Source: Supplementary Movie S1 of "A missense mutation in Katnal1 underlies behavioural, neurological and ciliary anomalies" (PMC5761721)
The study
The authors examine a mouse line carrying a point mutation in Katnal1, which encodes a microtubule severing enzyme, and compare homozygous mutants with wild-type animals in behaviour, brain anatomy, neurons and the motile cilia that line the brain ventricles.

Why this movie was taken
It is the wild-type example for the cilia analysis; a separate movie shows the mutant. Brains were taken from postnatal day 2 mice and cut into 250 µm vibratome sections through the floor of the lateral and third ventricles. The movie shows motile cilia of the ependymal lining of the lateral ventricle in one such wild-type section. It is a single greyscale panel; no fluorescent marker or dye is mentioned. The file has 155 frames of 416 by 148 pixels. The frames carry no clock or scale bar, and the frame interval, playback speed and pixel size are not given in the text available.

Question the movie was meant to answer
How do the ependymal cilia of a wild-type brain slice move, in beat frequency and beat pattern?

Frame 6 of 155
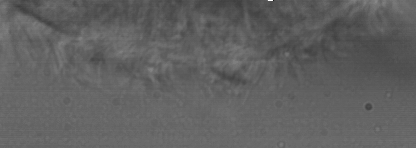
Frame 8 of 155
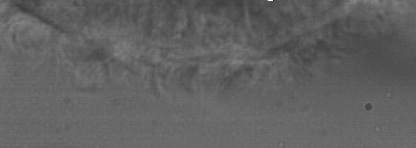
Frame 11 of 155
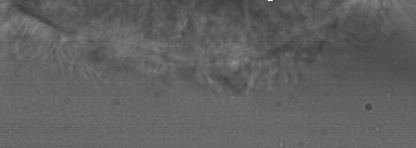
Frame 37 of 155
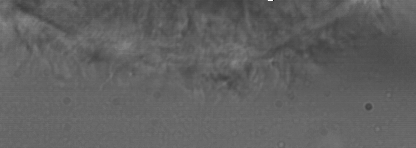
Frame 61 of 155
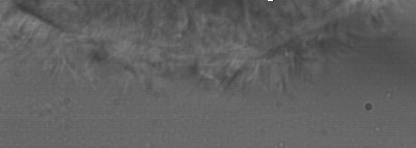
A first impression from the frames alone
The bulge tuft may keep phase for the whole movie, with an apparent period slightly longer than five frames. The notes call this a five-frame rhythm. In the sampled frames, the dense bundle or dark overlap is clear at 6, 11, 27, 37, 53, 58, 89, 93, 119, 124, 140, 150 and 155. An exact five-frame period does not link all of these, because the posture arrives progressively later in each five-frame cycle. About 29 cycles between 6 and 155, or about 5.1 frames each, puts most of them within about one frame. If so, the cilia hold one steady rate with little phase slip, although neighbours appear to run at other rates. That would suit a well-regulated, hydrodynamically locked tuft more than a loose immature one. Some frames fit poorly (84 and 128 show dark structure off phase), I judged the posture by eye, and undersampling hides the true rate.

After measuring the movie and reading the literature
Some brain cilia tufts keep steady separate rhythms
In this one newborn mouse brain slice a cilia tuft on the bulge keeps nearly constant phase through the movie, as do tufts at three other rates, but only 6 of 16 patches along the lining pass that test, and the apparent five-frame rhythm is probably a slowed-down illusion caused by too few frames per beat.

Not settled: the true frame rate of this movie, whether each tuft is one cell, and whether cilia are coupled by fluid. A stroke-direction test meant to identify the true beat rate failed.

What is seen is narrower. The first reader judged from stills that a dark bundle of cilia returns about every 5.1 frames. All 155 frames confirm it: the bulge has its main peak at 0.1968 cycles per frame, 4.3 times the median against at most 2.4 in 200 shuffles. Its phase stays within about a tenth of a cycle without a jump, about twice the scatter of a perfect clock injected into the same data, and correlation does not fade near lag 100. Some chosen frames (124, 11, 119) were poor examples.

How general is this? I divided the lining into 16 equal tiles. A real rhythm appears in 13, is narrow in 8, and keeps phase throughout in 6, at four rates: 0.162, 0.1965, 0.231 and 0.296. The other 10 fail, including the adjoining part of the bulge bundle and the tufts just beyond it. The tuft on the other side, near 0.21, wanders. So the lining mixes steady and irregular patches. Duplicate frames, stage motion and flicker do not explain the bulge peak.

The beat is probably faster than it looks. Mutant movies S2 and S4 show one field, yet successive frames correlate at 0.59 in S4 and -0.19 in S2, so S2 skips most of each beat. One interval ratio, 14.1, best links their local rates; none of 25 shifted pairings does as well, although strongest peaks agree in only 6 of 13 blocks. S1 resembles S2 in format. If exported alike, and if S4 is 500 frames per second, the bulge could beat at 28.5 Hz, above the published 22.4 Hz mean. That is inference.

Steadiness is not a wild-type mark: it holds in 6 of 6 chosen windows in mutant S2 and 3 of 5 in S4, but only 2 of 6 in S3. Hydrodynamic locking is untested; a shared cell-level rate would serve as well.

The paper reports mean rate, dyskinesia and structure only. Stable frequency patches matching single cells are published in zebrafish, and locally coordinated domains in mouse ventricle. What remains is one more case, followed by phase, in one newborn mouse slice, and a caution against reading beat rate or stroke direction frame by frame from this movie.

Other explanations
1) Steady tuft, no aliasing (about 15%): needs about 114 fps for 22.4 Hz; S1's rate is unknown. For aliasing: likeness to S2 only. 
2) Chance pattern picked from stills, or window choice (about 3% for the bulge): excluded by shuffles; but choosing windows at peaks did make steadiness look more general than 6 of 16. 
3) Codec, flicker, vibration (about 2% for the bulge): localised, non-integer period, harmonics, other peaks in tissue and fluid. More likely for patches at 0.1, 0.2, 0.4. 
4) Locking between tufts (about 5%): the bulge and the tuft beside it favour 0.1966 and 0.2106, but the second is unsteady, and weak or intermittent coupling is not excluded. One rate does span two adjoining tiles twice (0.296 and 0.231); whether each is one cell or two coupled cells cannot be told. 
5) Steadiness as a wild-type property: against, S2 6 of 6 and S4 3 of 5 mutant windows; S3, 2 of 6, is less steady but was chosen for abnormal cilia and has longer records.

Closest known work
Nearest, PMC9940908 (opened, passages): zebrafish nose, also brain tela choroidea; heterogeneous frequency patches, stable over 10 min, matching single cells, global synchrony ruled out. Left as new here: the same kind of patchwork in P2 mouse ependyma, with phase followed in one tuft, in one wild-type movie. 
PMC11870595 (opened, passages): mouse lateral ventricle, domains of locally coordinated ciliary motion, CBF varying over the field; domains defined by direction, phase not followed in the passages read. This leaves little new for mouse. 
PMC3555703 (opened, passages): rat ependyma at 400 fps; warns that 25 fps video misses cycles and that large apertures can mix frequencies. 
PMC4113993 (abstract only): Volvox pairs synchronise for thousands of beats when close. 
PMC9680496 (opened, passages): review citing entrainment of mouse brain cilia (Pellicciotta 2020), not found by search and not read.

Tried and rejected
My first claim that neighbours are 'mostly equally steady': it used windows placed on peaks (5 of 7 narrow); with equal tiles only 6 of 16 pass, so it was narrowed. Mean-intensity spectra: inconsistent peaks. Tip-layer direction against fluid flow to choose between aliases: inconsistent, also in well-sampled S4. Matching S2 frames to S4 frames: none shared. Calibrating frame rate by background vibration peaks: no clear common rate found (compared by hand only). Single-frame phases: too scattered (R=0.43), replaced by sliding windows with an injected-clock control.

